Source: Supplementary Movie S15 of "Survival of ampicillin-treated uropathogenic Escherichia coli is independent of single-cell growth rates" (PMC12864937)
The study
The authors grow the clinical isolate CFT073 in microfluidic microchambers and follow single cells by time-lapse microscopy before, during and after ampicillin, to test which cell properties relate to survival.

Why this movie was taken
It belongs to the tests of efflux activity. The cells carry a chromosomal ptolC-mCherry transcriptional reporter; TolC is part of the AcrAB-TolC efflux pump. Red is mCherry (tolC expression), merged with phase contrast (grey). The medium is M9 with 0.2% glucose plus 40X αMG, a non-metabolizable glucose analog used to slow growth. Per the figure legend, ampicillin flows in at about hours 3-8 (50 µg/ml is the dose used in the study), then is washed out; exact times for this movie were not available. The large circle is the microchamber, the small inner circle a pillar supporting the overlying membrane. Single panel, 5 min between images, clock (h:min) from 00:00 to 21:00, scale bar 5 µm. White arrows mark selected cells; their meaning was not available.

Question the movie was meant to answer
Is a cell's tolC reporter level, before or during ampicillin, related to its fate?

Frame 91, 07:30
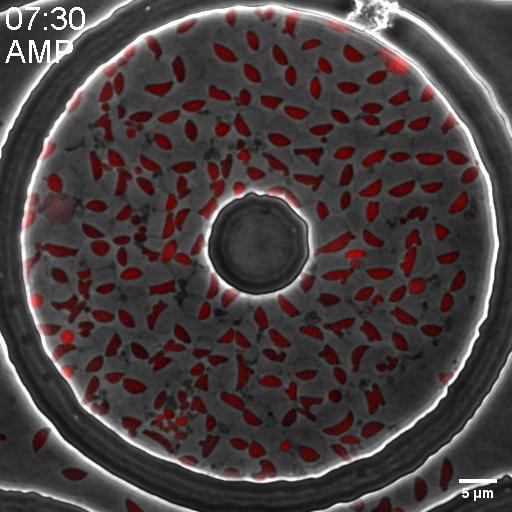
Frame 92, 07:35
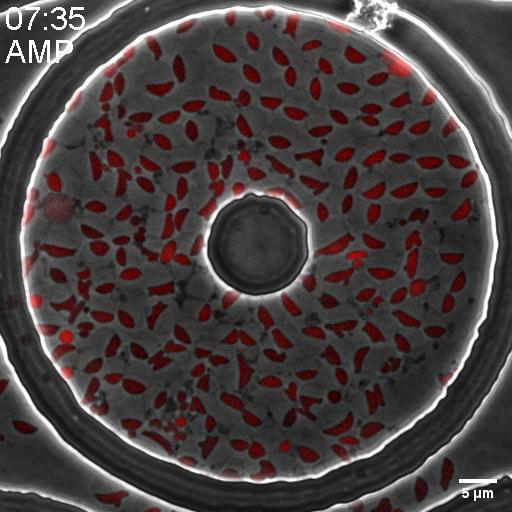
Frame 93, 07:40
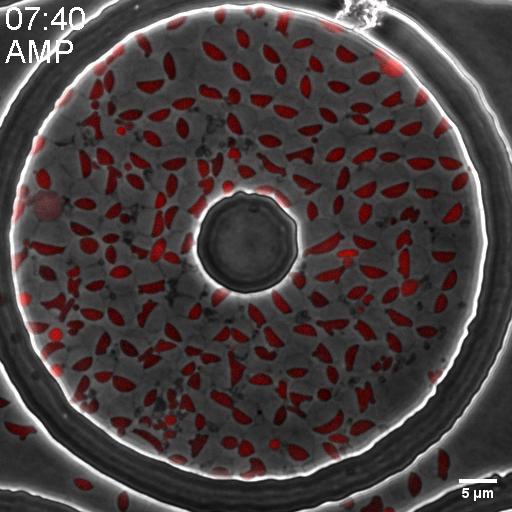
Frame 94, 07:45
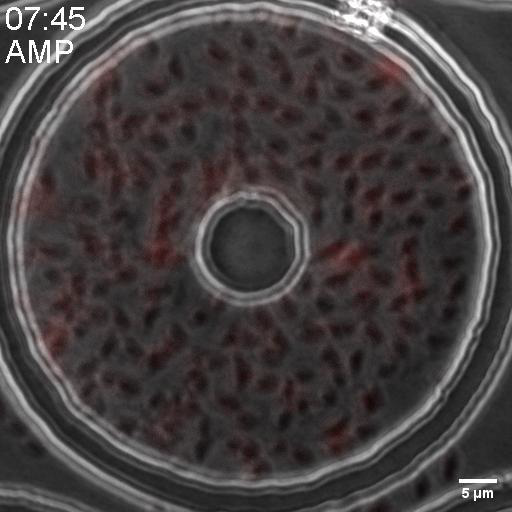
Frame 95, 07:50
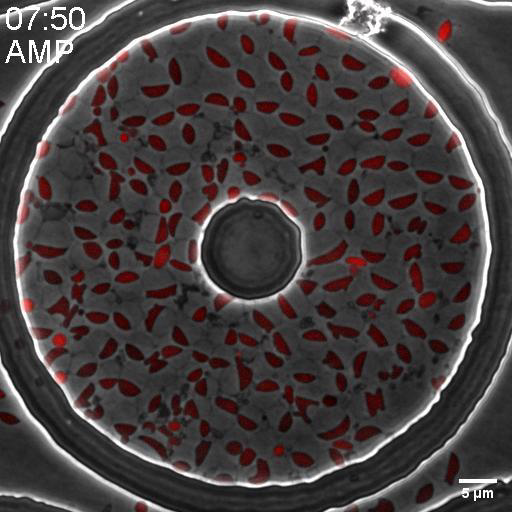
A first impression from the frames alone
Envelope growth is too large for stretching, implying continued membrane supply in cells counted as dying. Seen: the pale envelopes widen for more than ten hours after washout, to about 10 µm by the notes' measurements, and some of the crescent cytoplasms also lengthen. Known: lipid membranes rupture after only a few percent of area strain. Inference: a rod of about 3 by 1 µm has roughly 9 µm² of surface, while the two faces of a flattened 10 µm disc have about 150 µm². More than tenfold extra membrane must come from synthesis or from fusion of neighbouring envelopes. Synthesis would mean that many nondividing cells are metabolically active and L-form-like. Fusion would mean that neighbours share one outer membrane. Either differs from passive swelling.

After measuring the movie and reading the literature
Ballooned antibiotic-treated bacteria: envelopes widen after washout
After ampicillin is washed out, some non-dividing E. coli lie as dark crescents inside pale envelopes; in the two that could be tracked well the pale zone grew two- to four-fold over about six hours, and the largest envelopes are too big for stretching alone, so new membrane is likely but was not tested, and similar balloon-like E. coli are already known.

The decisive tests, labelling the envelope, blocking lipid or LPS synthesis after washout, and an osmolarity control, cannot be done on this movie. The source of the membrane is therefore inferred.

By the end of ampicillin most cells in the chamber are lens-shaped cytoplasms; after washout many lie against pale, thin-rimmed compartments. The first reader saw these compartments keep growing and argued that stretching cannot explain it.

The growth is real where it could be measured. Of 11 automatic tracks I accepted two. The pale zone of I rose from 13.7 to 52.8 µm2 (frames 137-217), and that of J from 20.2 to 41.8 µm2 (frames 159-230), with one-frame changes no larger than 3.4 µm2. The other nine traces, rising, flat or falling, were contaminated. At frame 217 the three largest measured envelopes covered 69-97 µm2. In a chamber 0.8-1 µm high that is about 170-230 µm2 of surface, against at most about 9 µm2 for a rod. No single rod was traced through, and some of the increase predates washout.

Synthesis fits better than fusion. Rims persist between neighbours in the sequences I inspected, and the one two-cytoplasm envelope followed arose by splitting of its crescent. One merger or lysis in S13 is unresolved.

A comparison of living and failing cells only leans the same way. Over two hours, seven crescent-bearing envelopes grew by a median 1.15 fold and six with dim, rounded cytoplasm by 1.00 (p=0.008). But no single increase exceeded twice its jitter, one dim envelope rose 1.14, one dim cell was collapsing, and the classes were unblinded. Loss of osmotic drive predicts the same result.

S13, with αMG, shows two giant envelopes, both gone by the next frame viewed. Six frames of S14, without αMG, show none. αMG at roughly 0.4 M may stabilise wall-damaged cells, as sucrose does in L-form medium; this is inference.

Fig. 6b of the source displays the balloons and the text mentions L-form and giant amoeboid shapes, but I found no measurement of them. Intact balloons are non-dividing there, not counted as dead.

The biology is largely known. Chikada and colleagues saw large spherical E. coli with a vast periplasm under a 1.1 µm ceiling, whose cytoplasm divided inside an intact outer membrane after drug removal. A review attributes spheroplast enlargement to membrane synthesis. What remains new is a clinical isolate, αMG medium, and a measured post-washout course in two envelopes.

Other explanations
1) Passive stretch only: bilayers rupture at a few percent area strain (established knowledge) while 3 of 3 large envelopes need many-fold more surface. A folded reserve could supply some early area. About 0.05.
2) Fusion as the main source: known in Deinococcus spheroplasts at 200 mM calcium; in S13 two touching envelopes at frame 142 appear as one at frame 154, fusion or lysis of one (unresolved). Against: gradual growth of I and J, and rims persisting where inspected. About 0.08 as main source; occasional fusion not excluded.
3) Uptake of lipid or vesicles from lysed neighbours: debris is abundant; untested. About 0.08.
4) Pale zone is a phase halo or fluid space: against, it has a rim, moves with its crescent, deforms against pillar and colony, and collapses individually. About 0.04.
5) Vacuole rather than periplasm: membrane identity is unlabelled; small pale vacuoles do occur inside some crescents (A, I). Changes which membrane grows, not the area argument.
For the dim-cell difference: loss of osmotic drive in dying cells predicts the same result as loss of synthesis, so that comparison does not separate them.

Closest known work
NEAREST, PMC7991099 (Chikada 2021, passages opened): E. coli K-12 in a microfluidic device, cell-wall inhibitors, 0.5 M sucrose. Under a 1.1 µm ceiling cells became 'large and spherical, with a vast periplasmic space' and did not divide; after removal of the inhibitor abbreviated Cef the cytoplasm divided into small portions while the outer membrane stayed intact; an outer-membrane synthesis inhibitor lysed cells during L-form deformation and division. Same: morphology, wall inhibition, cytoplasm splitting inside an intact envelope. Different: lab strain, sucrose. Left as new here: clinical isolate, αMG medium, and a measured post-washout growth course in 2 envelopes.
PMC7582836 (review, passages opened): spheroplast enlargement (E. coli among the species) 'is not accompanied by swelling due to water invasion' but by plasma and outer membrane biosynthesis; outer membrane fusion in Deinococcus with calcium. Same conclusion; there penicillin stays in the medium.
PMC5487896 (passages opened): Thermosipho outer-membrane balloons growing to about 12 µm; distant organism, no drug.
PMC7264237 and PMC9603335 (search abstracts only): Lelliottia spheroplast vacuoles; pathogenic E. coli proliferating as L-forms in meropenem.

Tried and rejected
Polar dynamic-programming tracker on 11 envelopes: 2 accepted (I, J); the other nine include rising, flat and falling traces and are not used. Counting and sizing red cytoplasms over time: median size fell from 3.2 to 1.6 µm2 (frames 87-130) and then rose to 3.0 (frame 188), total area fell; confounded by dimming, lysis and survivor selection, so not evidence for growth. Fusion as the cause of two cytoplasms in one envelope: rejected for the one clear case, a split. S7 and S9 as replicates: pale zone not visible. No further tests could be run: the call limit was reached.

